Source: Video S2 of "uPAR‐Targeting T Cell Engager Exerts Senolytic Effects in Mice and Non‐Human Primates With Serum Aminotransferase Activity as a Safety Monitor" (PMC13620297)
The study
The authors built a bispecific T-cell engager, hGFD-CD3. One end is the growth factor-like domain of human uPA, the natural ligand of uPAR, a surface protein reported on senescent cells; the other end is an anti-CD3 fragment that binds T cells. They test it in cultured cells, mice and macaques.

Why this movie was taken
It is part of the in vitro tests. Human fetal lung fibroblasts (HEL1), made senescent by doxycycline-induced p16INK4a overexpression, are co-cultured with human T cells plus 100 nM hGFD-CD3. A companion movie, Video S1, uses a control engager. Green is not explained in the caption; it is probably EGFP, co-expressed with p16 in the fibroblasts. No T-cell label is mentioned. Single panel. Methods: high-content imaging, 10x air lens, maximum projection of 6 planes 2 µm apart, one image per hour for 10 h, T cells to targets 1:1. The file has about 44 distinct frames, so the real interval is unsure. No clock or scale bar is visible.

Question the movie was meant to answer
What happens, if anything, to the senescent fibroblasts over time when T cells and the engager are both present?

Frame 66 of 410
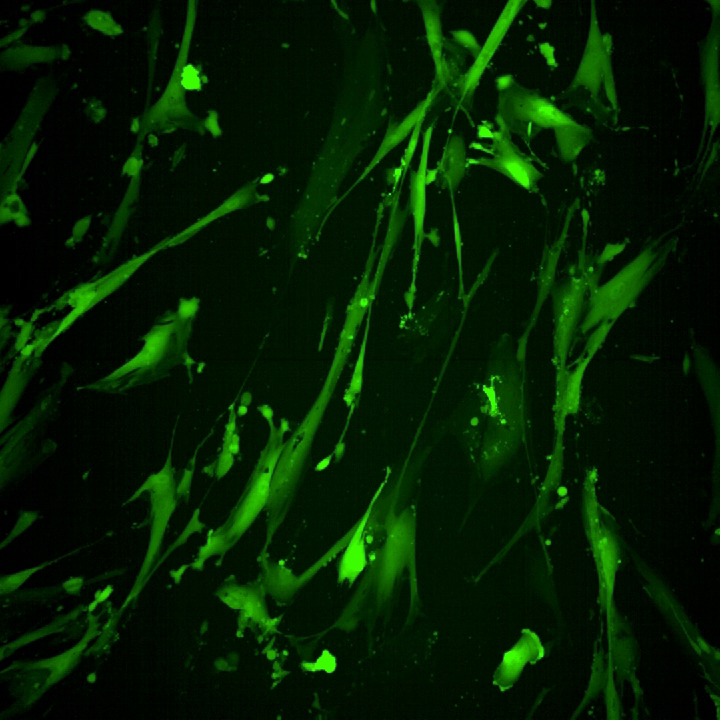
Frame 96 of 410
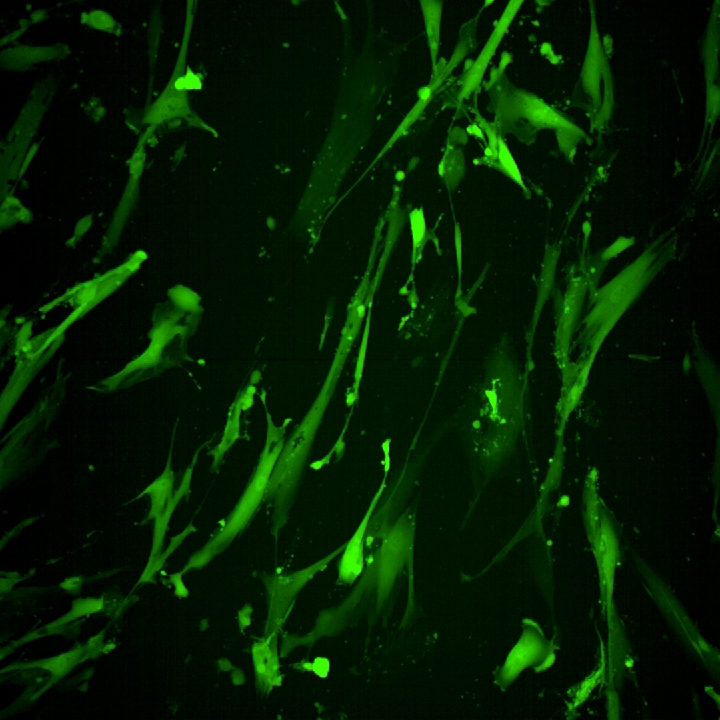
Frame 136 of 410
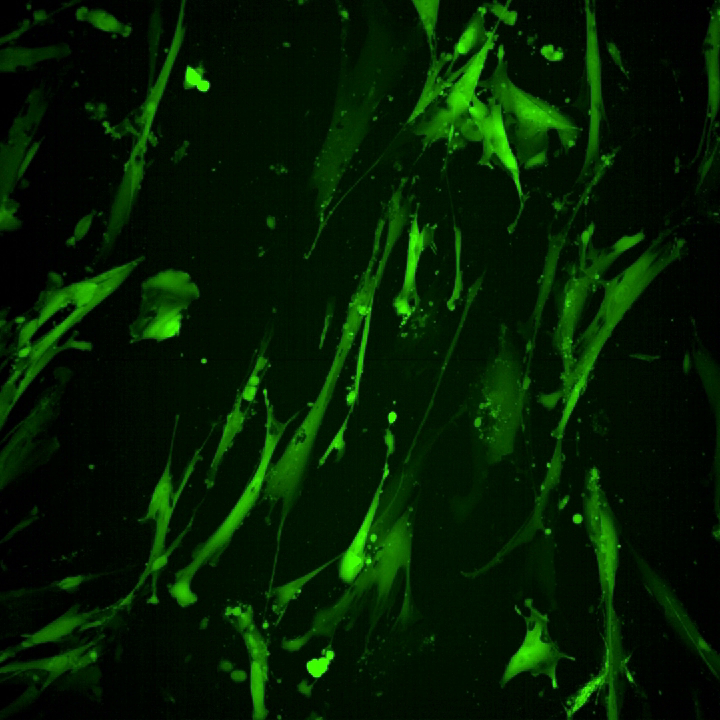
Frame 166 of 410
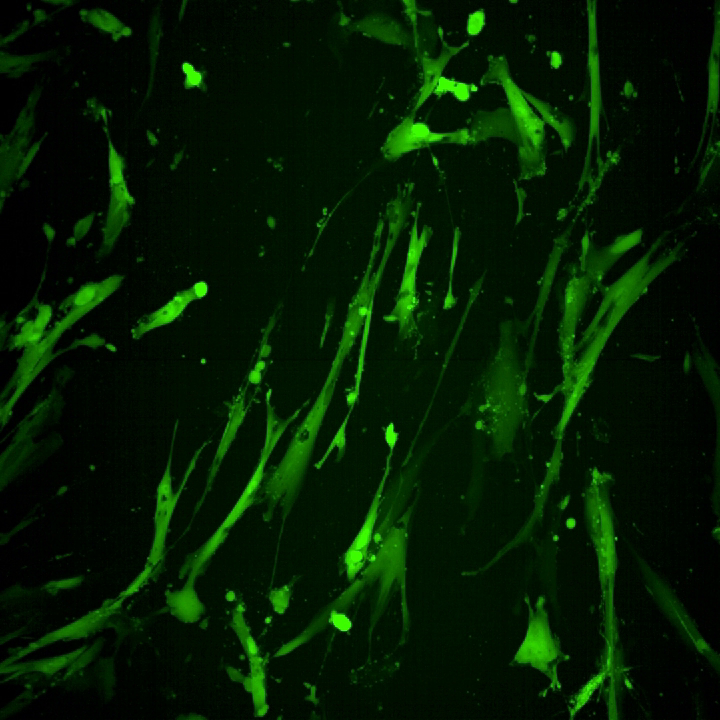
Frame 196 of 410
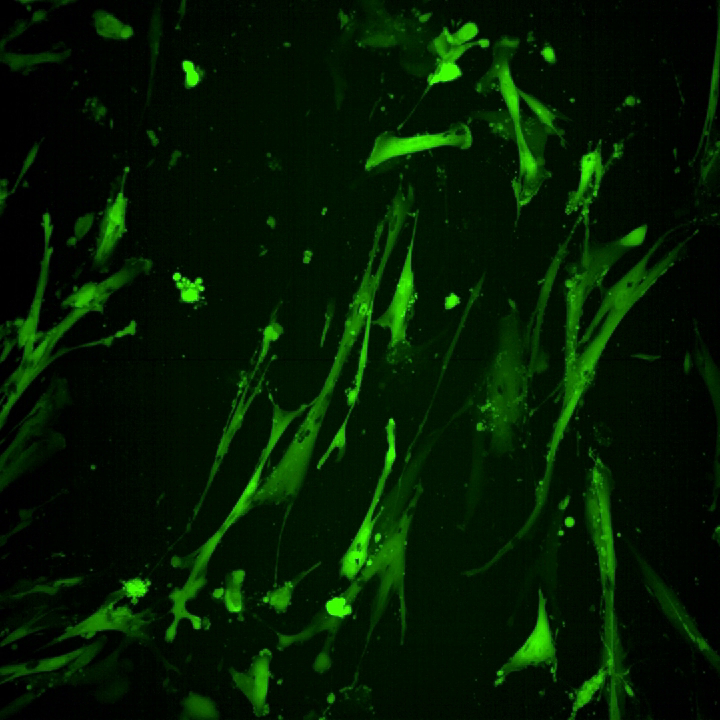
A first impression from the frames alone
The 'cell' that collapses, re-elongates and collapses again may be a pinched-off process without a nucleus. At 16-36 this object looks like a thin process running from the dim oval cell to a Y-shaped junction. From 48 the process swells midway, and by 113-157 it is a spindle on a very thin tether. It is a three-lobed ball by 178 and stays one to 244. It pushes out a stalk and foot at 254-256, is a smooth rod at 296-309, and is a ball again from 320 to the end. The notes read this as partial recovery and relapse after T-cell damage. If it is a severed piece of cytoplasm, its rounding and re-spreading would show autonomous cortex behaviour, not survival of a damaged cell. If it has a nucleus, the long pause in a blebbed state followed by re-extension would be a striking recovery-like event. The frames cannot tell these apart.

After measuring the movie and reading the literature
Collapsed cell seems to revive; identity unresolved
A small collapsed body in a T-cell killing movie seems to stretch out and collapse again, but a neighbouring strand shrinks onto it at that moment, so its identity is unsure, although a second, isolated body did much the same.

The first reader saw one small spindle collapse, stretch out and collapse again, and asked whether it was a piece without a nucleus. First, what cannot be tested: there is no nuclear dye, T-cell label or death reporter in these movies, and other cells in the same channel show no dependable nucleus. The nucleus question, and any role of T cells, therefore stays open.

The four shapes are seen in this one object: a spindle of about 100 px, a 20-px ball at 180-240, an extended body reaching 79 px, and a 20-px ball from 320. The spindle is not an outgrowth of the dim oval cell; its strand passes along that cell's edge and its tether stays when that cell moves.

Whether it is one object throughout is unsettled. A separate faint strand beside the ball collapses between 240 and 250, in the same step that the extended body appears, and the joint body is far brighter than the ball alone (51-63k against 33-40k units). Bright lobes sit on a dimmer rod until 290; at 300 they are gone, 27k units have left, and a bright patch appears on a contracting neighbour. That suits an exchange of identity: the strand becomes the rod and then the second ball.

Other measurements go against that. The bare rod (41k) is brighter than the whole strand (about 32k), yet suits the first ball extending, since extended shapes read brighter than balls. The neighbour already carried a bright bead at 290. And of the other 11 positions in the main movie where balls were tracked, one isolated ball, with no strand nearby at high gain, also extends, from about 32 to 52 px, shrinks to 24 px and then fades. My first draft missed it. In Video S1, with the control engager, none of 12 positions shows a free ball doing this without contact, though one bright body lying on a cell lengthens and shortens. One event against none is too few to tie it to the engager.

I put re-extension of the first ball, with strand material added and lost, at about 48%, and an exchange of identity at about 40%. Nothing found in the paper's text or supplement legends describes this; its figure images could not be opened. The nearest paper I opened, an anastasis review, already describes collapsed, blebbing cells regaining shape and fragments rejoining. What remains new is small: one isolated and one ambiguous extension followed by renewed collapse.

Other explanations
1. Identity swap (about 40%; lowered from the first draft's 75%): the strand retracted onto ball 1, became the rod and then ball 2, while ball 1 was carried off. For: coincidence in one step (1 of 1), joint signal 51-63k, lobes on the rod at 250-290, lobed bright patch on the neighbour at 300. Against: rod brighter than the strand; the neighbour already had a bright bead (494,364; 199) at 290 and was contracting, so the patch may be its own; lobes with a tail are also seen in the isolated case, so they do not prove two objects.
2. Piece without a nucleus re-spreading on its own (about 15%, inside the preferred reading). For: tether joining it to a second swelling. Against: not from the oval cell; ball area about 200 px is within the 96-435 px range of tracked balls, but size in pixels cannot exclude or prove a nucleus.
3. Nucleated damaged cell recovering then relapsing (about 25%, inside the preferred reading). No T-cell label, no caspase or calcium reporter.
4. Drift, focus or splice artefact (about 3%): neighbours stay fixed, few saturated pixels, regular steps.
5. Pick-up by a neighbour at 290-300: possible, not shown. In Video S1 a passing cell overlies a ball at 350-360 and exposes it again by 380.

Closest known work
Nearest: PMC6170572 (opened at passages), anastasis review: cells recover shape after shrinkage and blebbing, and apoptotic fragments can rejoin a recovering HeLa cell. Same: collapse, blebbing, re-spreading, fragments coalescing. Differs: death stimulus washed out, HeLa/H446 and others, nucleus and caspase markers.
PMC8410835 (opened at passages): T-cell hits can be sublethal and repaired, or add up to death; reporters in tumour cells, not rounding and re-extension.
PMC4552846 (opened at passages): cut anucleate Dictyostelium fragments bleb; leukocyte fragments too; no round-extend-round cycle in the passages read.
PMC9632905 (opened at passages): senescent tumour cells engulf neighbours; relevant only to the lost lobes.
PMC11809811 (abstract only): identity errors in tracking motile cells.
Left as new: at most a re-extension followed by collapse under a T-cell engager, 1 isolated and 1 ambiguous object.

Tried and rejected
First draft's strong identity-swap claim: rejected on recheck because an isolated ball in the same movie also extended and rounded again, and the rod is brighter than the strand. First draft's statement that no other ball re-extended rested on 2 other main tracks and 3 control tracks and was wrong. Region totals of 62.4, 64.0 and 64.8k at 240-260 are weak evidence of conservation: the same region varied from 58.6 to 65.0k at 180-230, rose to 77.9k at 300, cuts off the rod's foot and takes in other cells. Whole-neighbourhood balance at 290-300 is inconclusive because the neighbour moved. Nucleus search: strand widths and a gallery of other cells gave no reliable nuclear signal, so this test has no working positive. Main (280,599) is lobed at 150-190 and broad by 210-230, but keeps a process throughout, so was not counted as a free ball. Control (220,682) grows a short knob at 370-390 after a cell passes over it; not counted as unaided.

